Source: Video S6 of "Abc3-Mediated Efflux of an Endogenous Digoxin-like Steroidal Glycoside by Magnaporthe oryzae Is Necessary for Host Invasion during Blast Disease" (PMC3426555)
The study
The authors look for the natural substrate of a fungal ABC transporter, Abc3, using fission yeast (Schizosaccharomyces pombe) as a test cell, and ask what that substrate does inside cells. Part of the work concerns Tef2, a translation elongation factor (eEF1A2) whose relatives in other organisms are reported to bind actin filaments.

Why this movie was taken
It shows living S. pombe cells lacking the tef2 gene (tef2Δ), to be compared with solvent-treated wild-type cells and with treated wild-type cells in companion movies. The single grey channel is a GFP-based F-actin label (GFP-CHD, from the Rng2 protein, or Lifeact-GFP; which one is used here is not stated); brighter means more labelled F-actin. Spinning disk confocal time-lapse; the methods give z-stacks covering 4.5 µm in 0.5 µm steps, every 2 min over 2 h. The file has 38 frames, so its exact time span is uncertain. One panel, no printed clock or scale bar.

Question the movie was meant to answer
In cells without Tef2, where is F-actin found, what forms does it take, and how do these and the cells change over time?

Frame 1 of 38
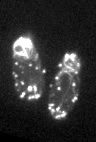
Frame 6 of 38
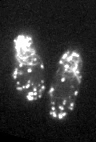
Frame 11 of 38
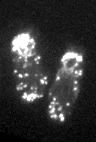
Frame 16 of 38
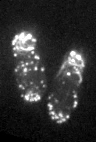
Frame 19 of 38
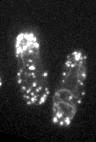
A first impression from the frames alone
Possible late switch from one-ended to two-ended polarity, with a sudden cable network at the second tip. Seen: one tip holds a saturated F-actin cap in frames 1 to 17, while the opposite tip shows mainly patches until frame 30. Curved strands or mesh appear there in frame 31 and recur, with changing layout, through frames 32 to 36 and 38. Meanwhile the cap opens and dims. Known: fission yeast normally grow first at the old end and later activate the new end (NETO), which shifts actin and formin activity to the second tip. Inference: the cap may be strong one-ended polarity followed by a late switch, rather than an actin-bundling aggregate. Loss of Tef2 could delay the switch through translation or cell size, or not affect it at all. The onset between two adjacent frames looks step-like, unlike gradual bleaching.

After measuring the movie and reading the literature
Second yeast tip gains actin cables late
In one of two filmed fission yeast cells lacking Tef2, actin cables massed at one tip also fill the other tip from frame 31 on, but whether that tip began to grow then is untested, and the suddenness probably reflects missing frames.

Fission yeast cells first grow at one end and later at both, building actin cables at the second tip. The first reader proposed that a tef2-deletion cell makes this change late in Video S6. The tests that would prove it (wall marks, polarity markers, raw z-stacks) are not possible here, and the nearest substitute, growth of each tip, gave mixed results.

The actin change is real in 1 of 2 cells. In the left cell, the interior of the lower tip is near cytoplasmic brightness in 30 of 30 early frames (0.74-1.54) and well above it in 7 of 7 later frames (2.48-4.37); the capped tip scores 2.0-6.2 by the same measure. Strands, a mesh and a ring are visible. A line-detector count missed the change, and patches were at this tip from frame 1.

The suddenness is doubtful. Between frames 30 and 31 the cell lengthens by 4.3 px, about five frames of growth, and fluorescence makes its largest drop. The file has 38 frames where the schedule would give about 61. Time is probably missing, although the partly clipped neighbour shows no jump. Display saturation also exaggerates the early cap.

Did the second tip start to grow? Measured against the neighbour's midpoint, the upper tip led in frames 1-30, and the lower advanced more across the change. But the neighbour grows too: another reference reverses the early result, frames 26-30 are already balanced or favour the lower tip, and after the step the fit favours the upper tip (0.91 versus 0.20 px/frame, large errors). An outline shoulder shifted in the expected sense, but started by frames 29-30 and reversed at the end. I give a growth switch about 45%, and fluctuating cables at an already active tip about 35%.

It is not shown to be a tef2-deletion trait. The neighbouring mutant has only intermittent lower strands, and the mutant in Fig 5B has actin at both ends throughout: 1 of 3 cells. None of 4 companion movies shows a clear late switch.

The paper describes spooling cables at 'the cell end(s)' without a switch or timing. Fig 3A shows one heavily stained end in mutant cells, compatible with prolonged one-ended growth. Late second-end activation, with For3-made cables, is known from other mutants and has been modelled as a sharp switch. What remains new is one example of late cable filling, with cause untested. Pulse labelling of walls in size-matched mutant and wild-type cells would settle it.

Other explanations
Biological or imaging source of the new cables (alternatives to the 45% reading):
1. Fluctuating cables at a tip already active, not a growth switch: about 35%. For: patches at that tip from frame 1; intermittent strands in the right cell and digoxin cells; lower-end loops at 30, 60 and 90 min in another tef2-deletion cell; post-step growth fits that do not favour the lower tip. Against: 7 of 7 late frames exceed all 30 early ones.
2. Focus, tilt or z-range change revealing existing cables: about 15%. For: position and brightness change at frame 31. Against: constant sharpness, z-stacks in the methods, projections in Fig 5B, and persistence through later shifts. Raw stacks unavailable.
3. Bleaching or display unmasking, or preparation for division: about 5% together. The lower interior brightens relative to cytoplasm; no ring forms. Desaturation does contribute to the 'opening' of the upper cap.

Separate question, why it looks sudden: a gap in time before frame 31, about 65%, compatible with any of the above. For: 4.3 px jump, largest fluorescence drop, 38 frames against about 61 expected. Against: no jump in the (clipped) right cell; no timestamps.

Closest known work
Nearest, PMC3475658 (opened in passages): growth starts at the old end; at NETO For3 is recruited to new ends to make cables and patches repolarise to both ends; fic1-deletion cells stay one-ended or activate late (120 versus 75 min). Same: late second-end activation in a mutant. Differs: other gene, growth scored directly from birth scars and DIC. Left as new: only an example of late second-tip cable filling in 1 tef2-deletion cell, without proof of growth.

PMC3507836 (opened in passages): NETO modelled as a sharp switch, delayed or absent in mutants. Theory, no tef2.

PMC7464287 (opened in passages): models one-ended to two-ended transitions and tip fluctuations of Cdc42. Not actin.

PMC4737401 (abstract only): Cki3/Tea1 timing of NETO.

Searches on tef2/eEF1A in fission yeast returned nothing on NETO in tef2-deletion cells; title/abstract search only.

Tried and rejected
Two whole-cell segmentations merged or broke the cells and were not used; one script crashed. Length in frame 38 failed (wrong tip) and is excluded. Line-opening counts do not show the step. The first width profile was too jagged. Per-tip growth depends on the reference point, and its post-step fit goes against a switch. The right-cell index is low (1.4-1.7) in frames 18-19 where strands are visible, so it misses sparse cables. Right-cell length after frame 30 is clipped. The second control cell's lengths are contaminated by a neighbour. Not run: the tip index on the companion movies.

